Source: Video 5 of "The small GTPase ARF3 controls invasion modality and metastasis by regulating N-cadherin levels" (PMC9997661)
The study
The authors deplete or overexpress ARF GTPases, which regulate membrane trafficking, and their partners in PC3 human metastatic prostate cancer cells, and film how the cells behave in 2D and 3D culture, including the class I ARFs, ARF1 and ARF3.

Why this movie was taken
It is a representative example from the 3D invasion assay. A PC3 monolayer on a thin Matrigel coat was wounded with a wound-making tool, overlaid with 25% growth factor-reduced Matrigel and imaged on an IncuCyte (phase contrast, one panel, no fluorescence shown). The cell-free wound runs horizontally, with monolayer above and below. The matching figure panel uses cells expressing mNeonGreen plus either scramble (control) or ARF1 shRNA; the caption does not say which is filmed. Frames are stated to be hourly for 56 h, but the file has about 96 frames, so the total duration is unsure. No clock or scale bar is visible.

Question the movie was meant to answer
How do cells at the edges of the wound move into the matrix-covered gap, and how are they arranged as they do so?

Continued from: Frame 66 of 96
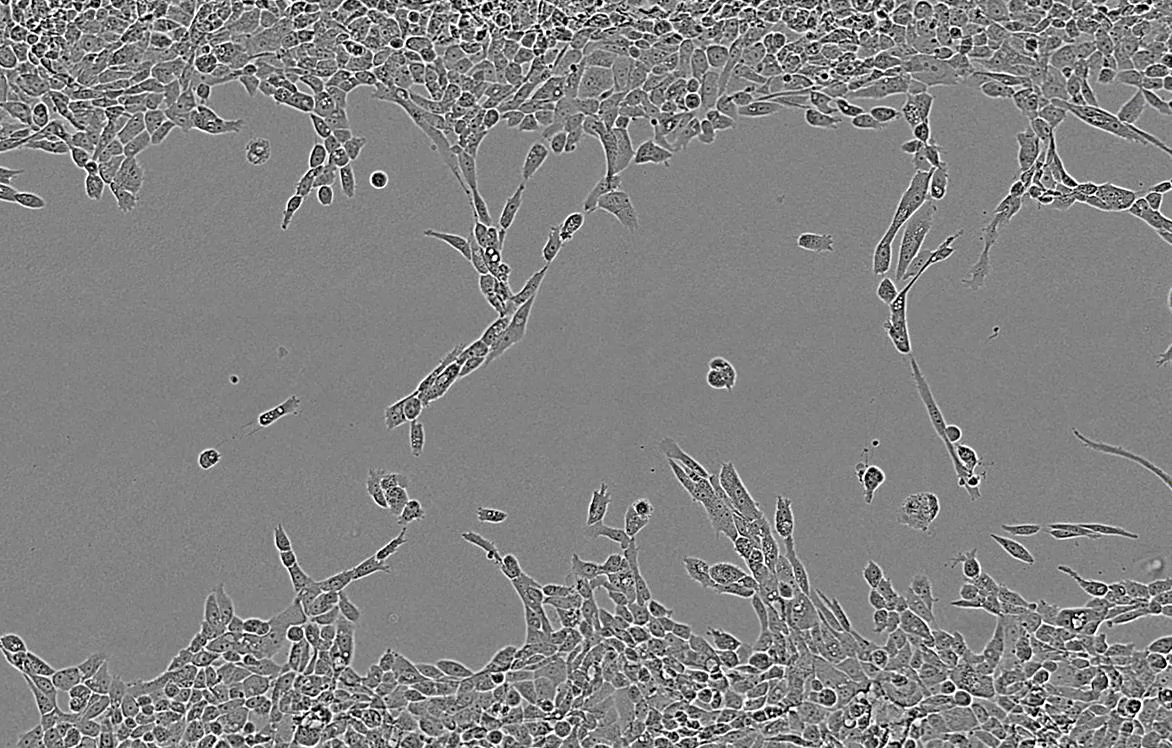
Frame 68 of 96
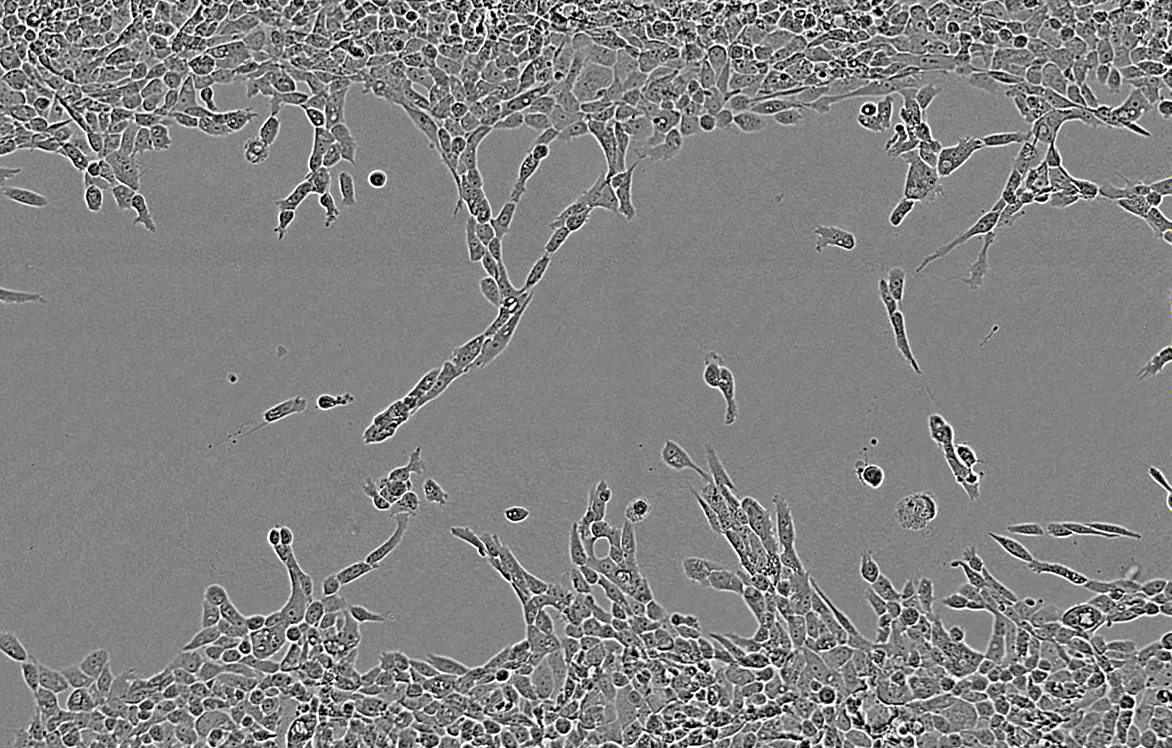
The network comes close to bridging the wound, but its cells still repair one attachment while losing another. The central trunk breaks from its newer upper branch, then cells fill the gap and reconnect it. The trunk's tip advances first, then stalls. The cell that came up to meet it goes back to the stray cluster, so that recruitment did not hold. From the lower margin, a nearly continuous file now reaches the same cluster.

Farther along, the upper file draws out toward the other stray cluster, then snaps near its base. The rear retracts and links sideways to a neighbouring strand, probably because tension exceeded junction strength.

In the open gap, a round cell elongates and runs up the leader's trailing fibre, supporting path-following. The doublet made when two free cells met, compact at frame 66, also stretches out again.

At the lower margin, one outgrowth's tip cell rounds and becomes two, probably by division; another outgrowth closes around a small cell-free space; and a free elongated cell is joined by margin cells.

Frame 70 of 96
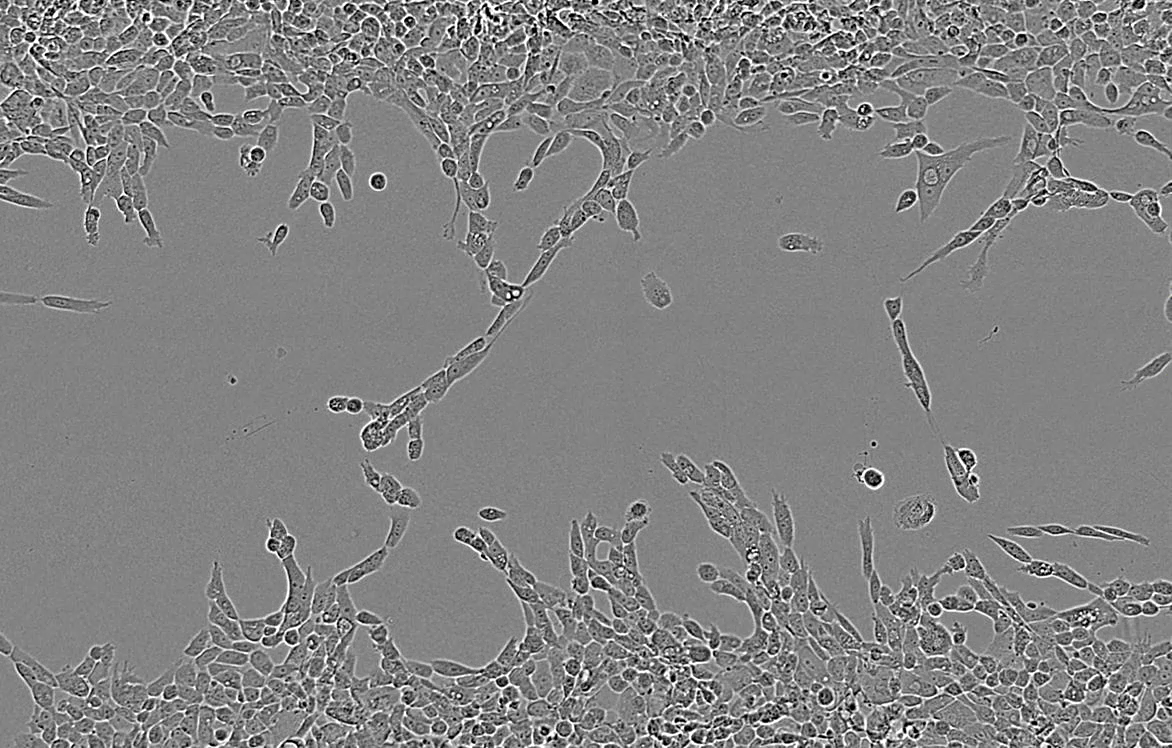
The network keeps gaining cells at its front while losing support behind. The central trunk's middle upper branch breaks: its rear shortens toward the margin, while cells ahead of the break stay with the trunk and link to the neighbouring branch. The tip itself barely advances, but the two cells migrating in front of it come together and reach it, leaving their fibre trail behind. A cell probably from the stray cluster also joins the tip, so that recruitment recovers, yet the wound remains unbridged.

Farther along, the detached file briefly becomes continuous with the other stray cluster, then draws back to a thin process, probably because contraction outpulled new junctions. A free pair between the margins appears to split: one cell travels rapidly upward and then shortens, while the other probably joins the thick lower strand.

One upper-margin cell flattens into a very broad shape, showing strong local spreading without much invasion. A lower outgrowth regains contact with the round stray beside it, which its cells had already touched and let go, so capture is being tried repeatedly.

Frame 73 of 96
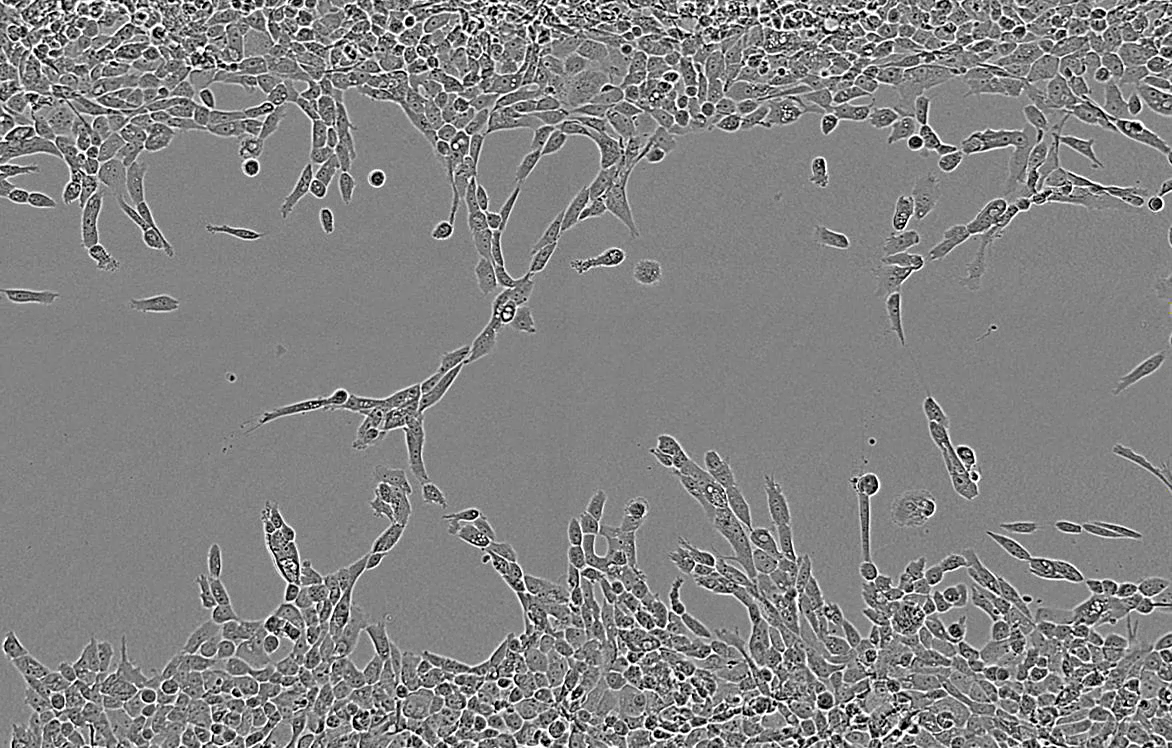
The network comes closest yet to closing the wound, but gains in one place are offset by breaks in another. Farther along, the detached file regains its upper strand early, making an almost continuous line to the stray cluster. It then splits in the middle: some cells go back with the strand, others stay with the cluster, and a fine thread remains between them, so the weakest junction probably fails under pull from both ends.

Cells rebuild the central trunk's middle branch, and its tip forks late. One arm stretches along the fibre trail of the cells it has just absorbed, strengthening the case for reused paths; the other turns toward the lower margin's strands and nearly meets them.

From the lower margin, a slender process touches a debris-flanked round stray, withdraws, then touches it again, suggesting repeated probing. The thick strand's tip gains little ground while its side fingers separate. The very broad upper cell narrows into the neighbouring strand, so its spreading was temporary.

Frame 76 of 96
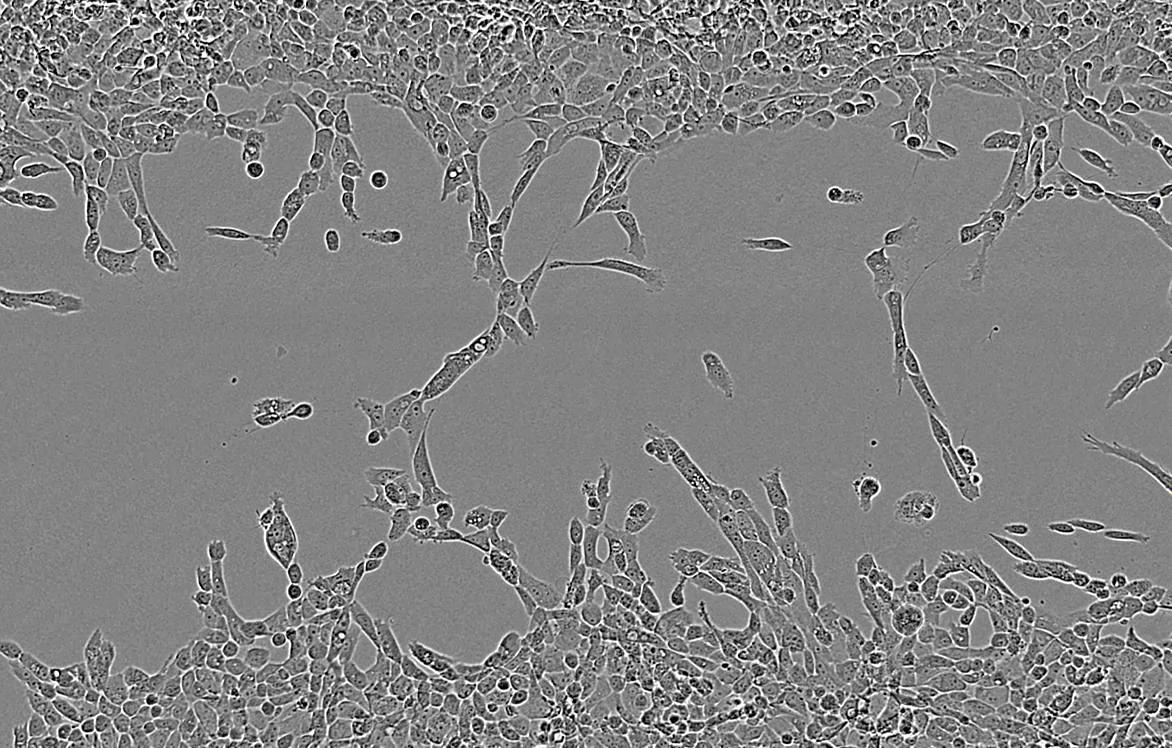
The margins now become linked by cells across the wound, and the new bridge is strained almost at once. The trunk's descending arm meets cells ahead of two lower-margin strands, and by frame 75 those cells form an arch joining both. By frame 76 the arm's top has drawn out to a fine contact and the arch's other side is thinning, while the trunk's farther upper branch has snapped. Tension transmitted along the chain probably exceeds its weakest junctions. The side arm breaks off and shortens into a compact cluster, leaving one round cell that then moves back to it.

Farther along, the file becomes continuous from upper strand to stray cluster, then breaks near its upper end, leaving a thread. A spread cell descends from the margin, trailing a tail, and joins its rear.

Individual cells also switch modes: a strand's round tip cell detaches and migrates off, and the cell that had travelled upward from the split pair, compact at frame 73, elongates and moves steadily back toward the lower margin. The slender probing process retracts, leaving its stray behind.

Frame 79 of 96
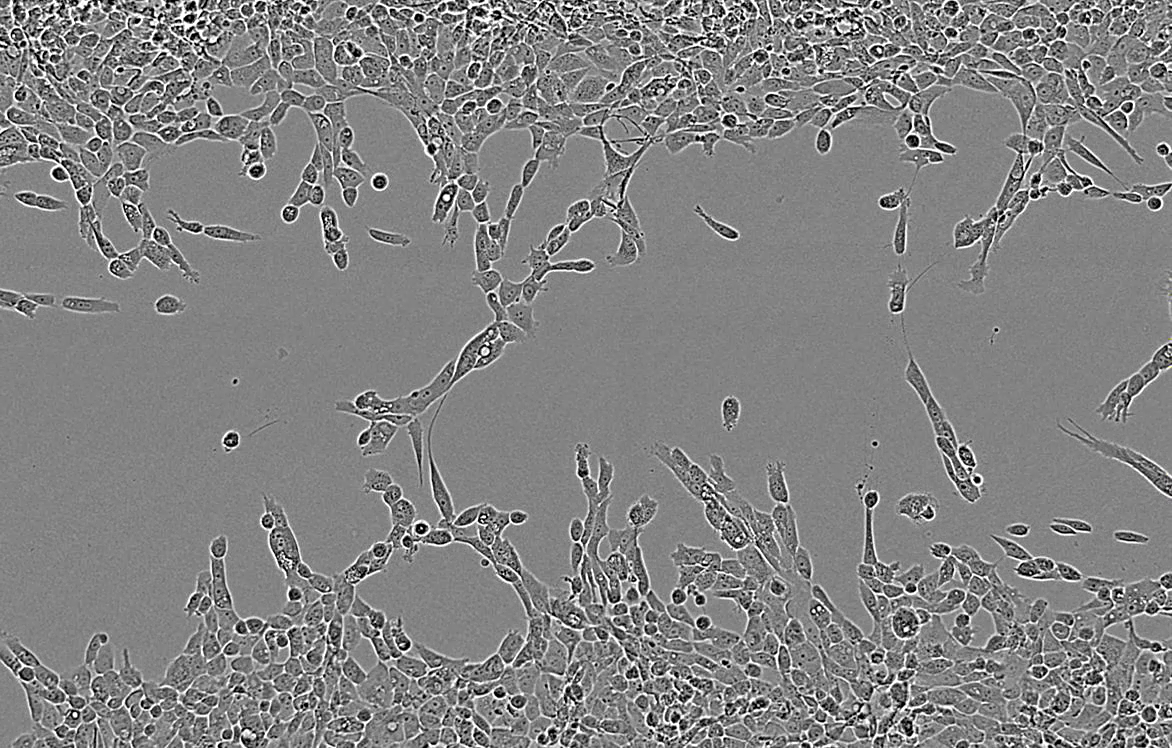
The bridge holds, though only by a thread. The cell linking the trunk to the lower-margin arch stays attached through frame 79 while its upper end draws out into a long, thin process, so this contact is probably bearing tension. By frame 79 a second tapered process from the trunk's front group points down beside it, perhaps a parallel link in the making.

The trunk also repairs itself. It retakes the compact cluster by frame 77, then one cell leaves along the fibre trail and rounds up alone. Its snapped farther branch reconnects through the side arm, and after the resulting loop opens, cells restore a more direct link.

Farther along, the file's rear peels back toward the upper margin, leaving a thin thread, while its front barely moves. Near the upper margin's other end, two leaders detach from their files. The debris-flanked stray is now joined to the lower margin by a stalk that lasts from frame 77, so repeated probing probably ended in stable adhesion.

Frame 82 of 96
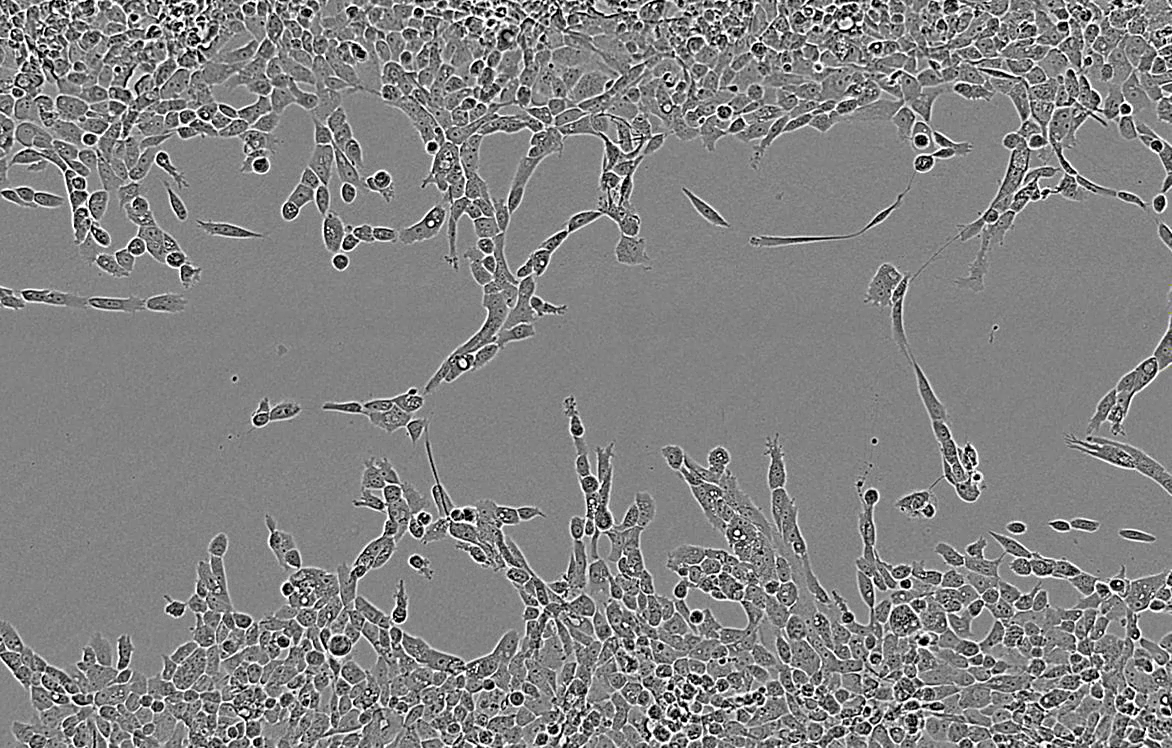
The bridge is remade rather than maintained. By frame 80 the original process has let go of the trunk, but the second process meets the lower-margin cells, confirming the parallel link. That link parts by frame 81, and by frame 82 a thin upward process almost touches the front group again, so each contact across the wound is short-lived even though cells keep replacing it. One cell drops off the arch and rounds up.

A cell leaves the trunk's front group along the fibre trail and catches the round cell ahead. This repeat use strongly supports path-following.

Farther along, a cell in the broken file rounds up and becomes two, probably by division; the daughters spread and elongate, refilling the link to the stray cluster. Division can therefore repair a file. A cell from its rear instead stretches sideways into open matrix, trailing a fine tail.

Capture continues elsewhere: a compact cell that had crossed from the open gap extends a process and joins the thick lower strand, and another is added to a free file near the upper margin. The debris-flanked stray's stalk persists.

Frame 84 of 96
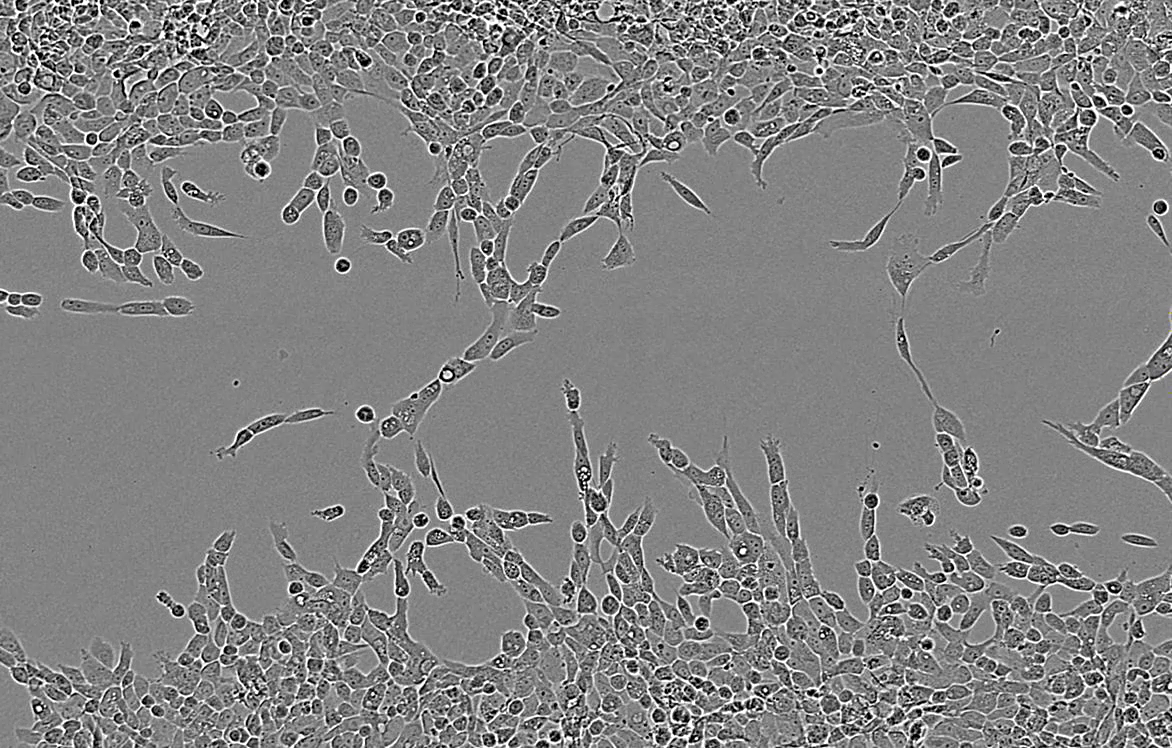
The bridge is rebuilt on a new route, this time through cell bodies rather than a thread. In frame 83 the thin process below the trunk shortens into two spindle-shaped cells, while a front-group cell reaches down toward the arch's left-hand strand. By frame 84 that cell joins the trunk's spread tip to that strand. Broader junctions probably share the load better, though earlier links failed quickly.

The front group also splits up. Some of its cells briefly link with the pair ahead, then a three-cell file leaves along the fibre trail, with a round cell stranded between it and the trunk.

Farther along, cells advance along the file's remaining thread and restore its upper attachment; its upper cell rounds in frame 83, then spreads widely. The next junction is drawn thin, so tension may simply have moved. The cell that stretched sideways pulls back its front and shortens, connected by its tail to cells descending from the margin.

Near the upper margin's other end, a long free file splits in two.

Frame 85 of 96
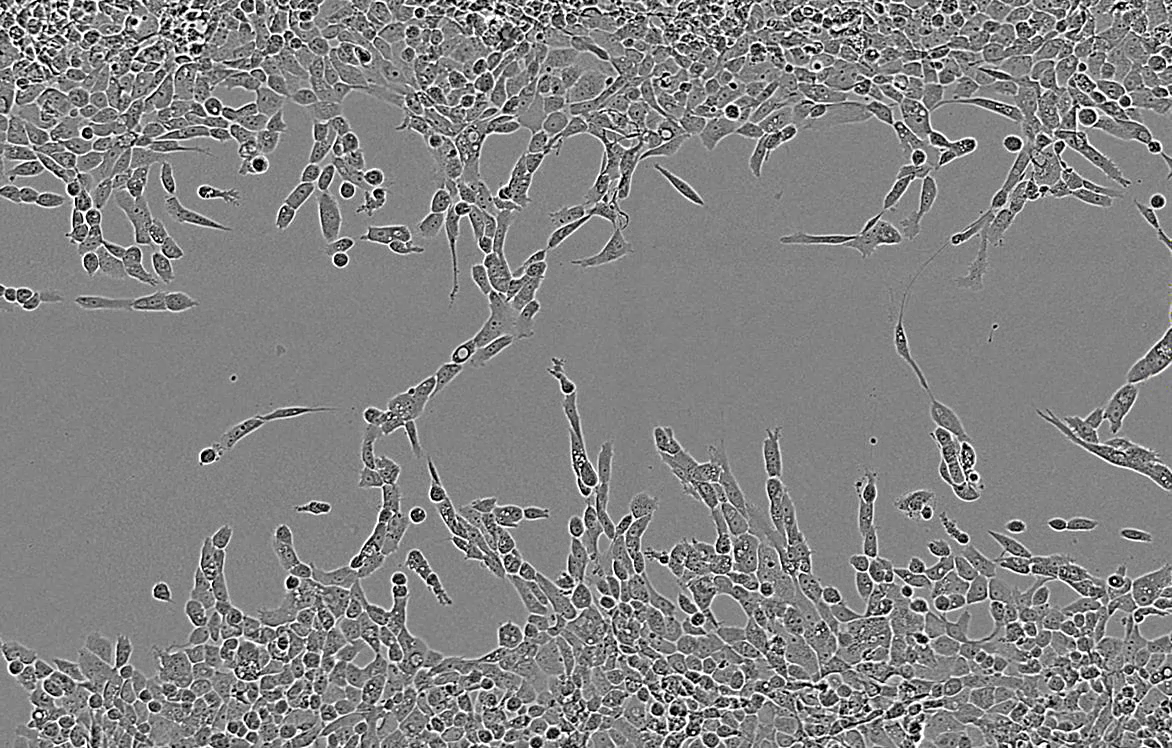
The trans-wound bridge survives this interval, while the cells around it redistribute. The trunk's front group stays joined to the left-hand lower strand, though both sides of the contact are now narrow. The stranded round cell is reattached at the tip. A vacuolated cell moves back toward the upper margin, drawing the trunk into a slimmer file, so cells shift within a chain whose end holds. One of the two spindle cells probably joins the front group; the other heads the right-hand strand, and their tips nearly meet, a possible second link.

The free three-cell file stalls as its leader rounds up, either losing grip or preparing to divide.

Farther along, the widely spread cell leaves its place in the file, leaving a fine curved process to hold the connection. It probably joins the sideways group, whose leader has re-extended, reversing its retraction.

At the lower margin, a tall strand reaches forward with a branched tip while its rear nearly separates from followers, and a stalk lets go of the left-hand strand, its end now two rounded cells.

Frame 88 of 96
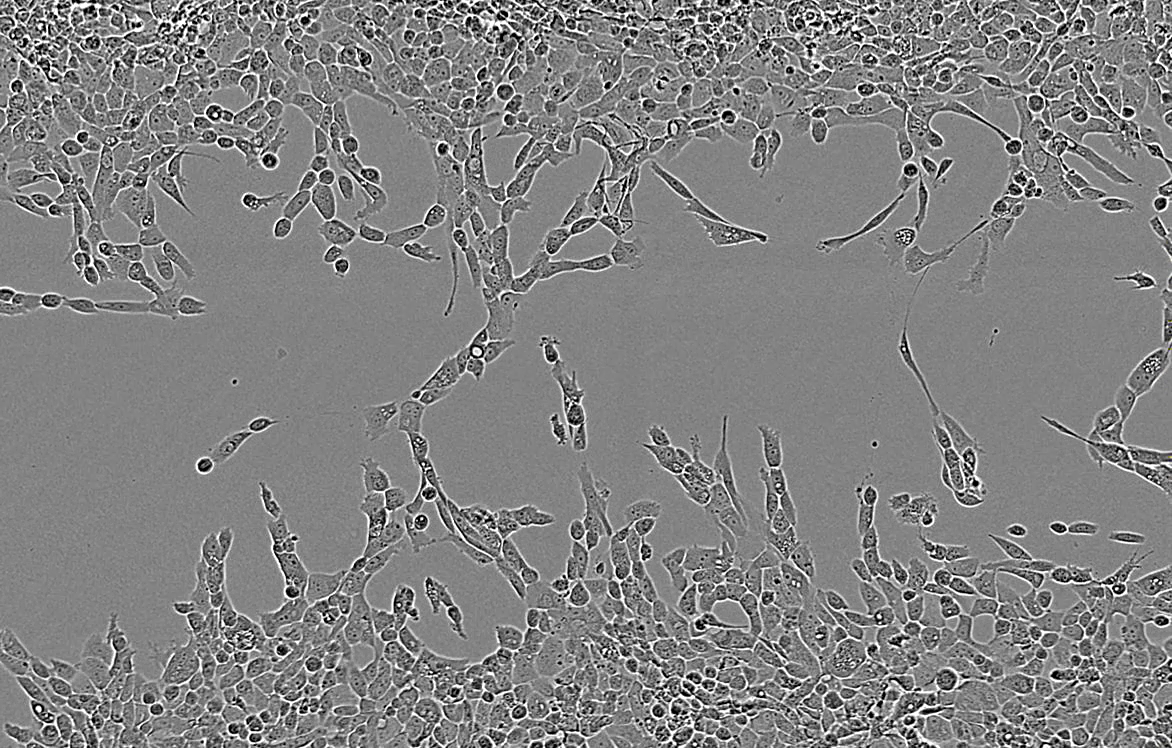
The bridge survives by changing partners. By frame 86 the possible second link has formed: cells join the trunk's front group to the right-hand lower strand, while the left-hand contact narrows. That contact is gone by frame 87, and the left-hand strand shortens; by frame 88 one of its cells reaches the right-hand strand's flank. Load probably passed to the new junctions before the old ones failed. Behind the bridge, the trunk's farther upper branch parts at frame 86, and by frame 87 cells from the trunk's upper junction reach sideways, reconnect it and close a loop.

A cell spreads broadly ahead of the trunk tip, beside the trail of the free file, whose leader stays rounded without visibly dividing.

The tall lower strand is refilled by elongating followers, then breaks by frame 88, so recruitment only delayed its detachment.

Farther along, the sideways leader unit breaks free by frame 86, crosses open matrix and meets a spindle cell near the upper margin; the curved process persists. At the lower margin, a strand captures a small unit ahead and lengthens.

